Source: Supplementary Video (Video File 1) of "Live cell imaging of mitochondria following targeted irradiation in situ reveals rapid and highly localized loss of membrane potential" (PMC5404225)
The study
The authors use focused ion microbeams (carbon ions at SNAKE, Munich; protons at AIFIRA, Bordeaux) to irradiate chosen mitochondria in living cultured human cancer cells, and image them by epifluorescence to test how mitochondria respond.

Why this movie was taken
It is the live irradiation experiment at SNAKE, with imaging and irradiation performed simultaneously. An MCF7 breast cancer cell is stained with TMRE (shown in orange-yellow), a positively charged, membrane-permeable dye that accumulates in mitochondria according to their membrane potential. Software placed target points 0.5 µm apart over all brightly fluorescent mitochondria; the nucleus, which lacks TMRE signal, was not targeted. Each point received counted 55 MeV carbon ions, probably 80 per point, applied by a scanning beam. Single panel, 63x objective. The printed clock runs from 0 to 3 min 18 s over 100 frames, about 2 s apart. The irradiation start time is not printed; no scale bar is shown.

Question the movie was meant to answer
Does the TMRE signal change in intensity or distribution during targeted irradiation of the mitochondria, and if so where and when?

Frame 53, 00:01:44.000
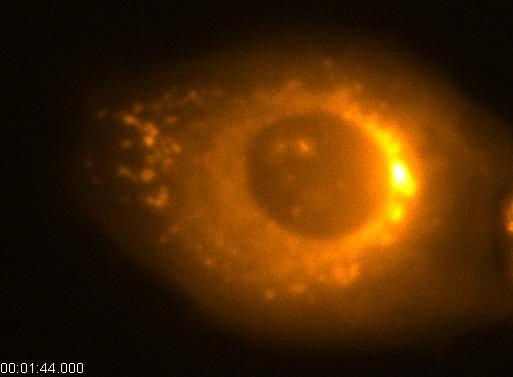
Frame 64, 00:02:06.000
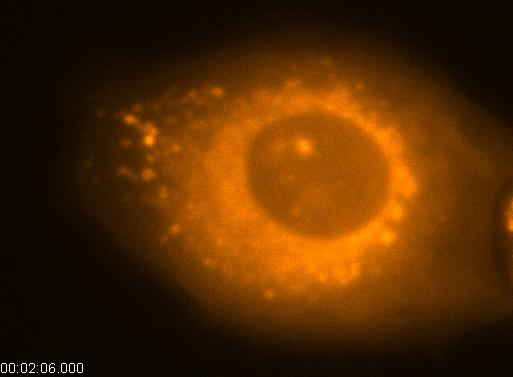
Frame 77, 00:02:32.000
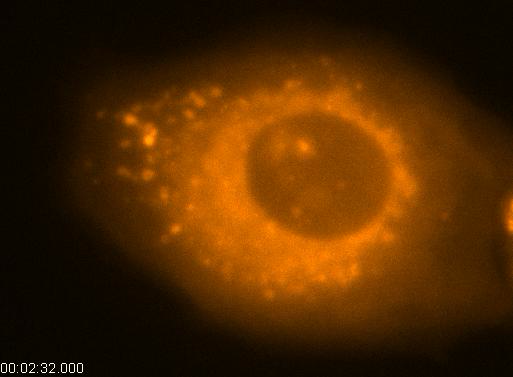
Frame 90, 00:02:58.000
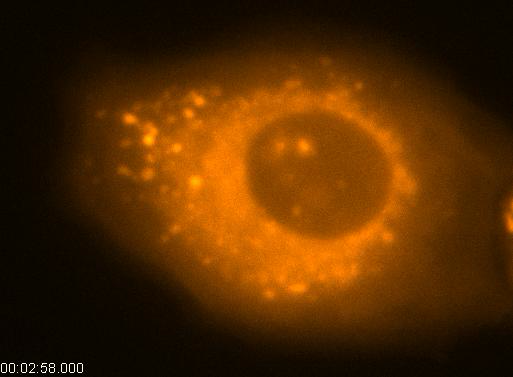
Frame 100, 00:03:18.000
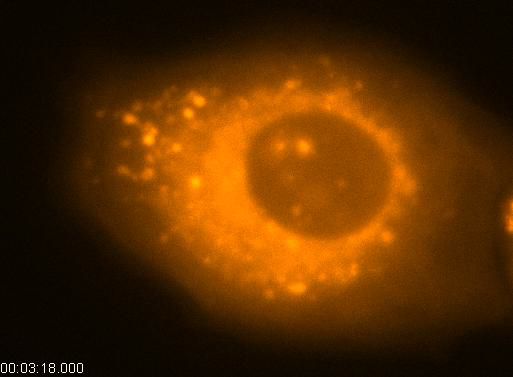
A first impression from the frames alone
A few mitochondria in or beside the struck zone gain TMRE and keep it. Frames: a spot within the emptied flank brightens in place and remains among the brightest to the end. A pair at the upper edge also gains, as does an elongated mitochondrion in the lower cluster. Some sites held stained mitochondria before the front. Inference: either struck mitochondria repolarise within about a minute, or missed ones reload from dye-rich cytosol. Recovery after dense ion tracks would be notable. Movement through focus is possible.

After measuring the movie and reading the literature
A few ion-struck mitochondria refill with dye
In one cancer cell, a carbon-ion beam emptied nearly all targeted mitochondria of a voltage-sensing dye, and about 3 of 52 sites filled again one to two minutes later, two of them clearly in the same place and shape as before.

What cannot be tested comes first: there is one cell, no target map for it, no second marker, no z-stack and no uncoupler. So dose per organelle and cause stay open.

The beam sweeps from left to right and mitochondria lose TMRE as it passes. The reader saw a few spots behind the front become bright again. That is real. Of 52 bright sites that emptied, 3 regained dye: one in the flank (A), one of the upper-edge pair (B1) and an elongated body below the nucleus (D). The other member of the pair (B2) also brightened, but at a site with no stable stained body in frames 2-9. Gains are far above frame-split noise.

For B1 and D these are very probably the same mitochondria. They return less than 1 px from where they were, with similar width and shape, to about 85% of their earlier height above background (montages). A random site would lie that close to an earlier mitochondrion about 3% of the time. A is 3 px off and less certain.

Dye supply alone does not explain it. Contrast relative to local cytosol rises 3.5-9 fold, while four distal mitochondria that never emptied stay flat or fall. Some evidence goes the other way: a nucleolar spot also doubled in contrast, and a small sharpness step at frames 88-92 coincides with part of A's rise. The onsets come earlier, so focus may add to the gain but is unlikely to make it. Real uptake normally means restored membrane potential; that is inferred, and fusion with an intact neighbour would look alike.

A and B1 wait about 110 s and D about 60 s. Their first rises look close in time, but half-rise frames run from 70 to 86, so I do not claim a common trigger.

The paper partly has this. It says some struck mitochondria reappear dimmer within seconds and mentions repolarisation over 600 s. Its Fig 3d even shows the refilled spots, without comment. Yet it describes 80 ions or more as total depolarisation, and Fig 3c measures none of these organelles. Reversible TMRE or TMRM loss in single mitochondria is well known with light (PMC6856616; PMC4244163).

Verdict: a real, rare, delayed refilling, and a modest new case of known behaviour. What is left as new is the count, the delay and the in-place match. A target overlay, MTG co-stain and final FCCP would settle the cause.

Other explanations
1. Missed, still polarised mitochondria passively reloading as cytosolic dye rises. FOR: the struck flank rose from 67 to 127. AGAINST for B1, A, D: they had emptied to near cytosol level, and their ratio to cytosol rose 3.5-9 fold. Slow uptake is not excluded. About 0.1; higher for B2.
2. Movement or focus. FOR: B2, the A offset, the nucleolar gains, the small sharpness step at frames 88-92. AGAINST: onset precedes that step by about 20 frames for A, B1 and B2 and starts earlier than it for D; distal sharpness is flat at frames 60-75; jitter is only about 0.5 px, period 2; B1 and D regain their old shape. About 0.1 for B1, 0.15 for D, 0.35 for A and B2.
3. Fusion with a polarised neighbour. No merger seen, widefield cannot exclude it. About 0.1.
4. Binding of dye to damaged membrane, or dequenching. Dequenching does not fit emptied sites; new binding is untested. About 0.05.
5. Noise or display scaling. Excluded by split nulls and same-frame references.

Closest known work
Nearest: PMC5404225 (source, opened). Same: struck mitochondria can reappear; later repolarisation is mentioned; Fig 3d shows these spots. Left as new: the count (3 of 52), the 60-110 s delay, and the in-place match for two of them in an irradiation described as total.
PMC6856616 (opened, passages). A HeLa mitochondrion loses TMRE at about 9 s and regains it at about 16 s with MTG kept. Differs: continuous laser light, seconds.
PMC4244163 (opened, passages). Reversible TMRM loss and re-uptake in myotube mitochondria in epifluorescence; warns about focus. Differs: light, repeated flicker.
PMC6009383 (opened; only the abstract was available). Laser photosensitisation of half the mitochondria causes loss in unirradiated ones, the opposite direction.
PMC4341815 (opened). SNAKE status report, no match for mitochondria or TMRE.

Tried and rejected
Dropped: a near-synchronous switch-on of A, B1 and B2. First noise crossings agree (frames 66-67), but 10% points are 68, 68, 65 and half-rise 85, 79, 70, and a nucleolar spot changes at frames 62-67 too, so no cell-wide trigger is claimed.
Rejected: noise (split null); duplicate frames (none); gain merely proportional to cytosolic dye; Fig 3c's bump as the same event.
Results against: the lag test over the whole flank is weak (r 0.32); for A alone the best lag is 3 px; an earlier count used a reference window in which D was still bright and gave 2 of 54, replaced by a check. A blinking spot (x177 y147; on 50-65, off 66-68, on 69-72, off 73-79, on from 80) lies at the zone's edge with no bright precursor and is not counted. The reader's "about a minute" fits D, not A or B1.
Eight literature searches found no other ion-beam recovery report.

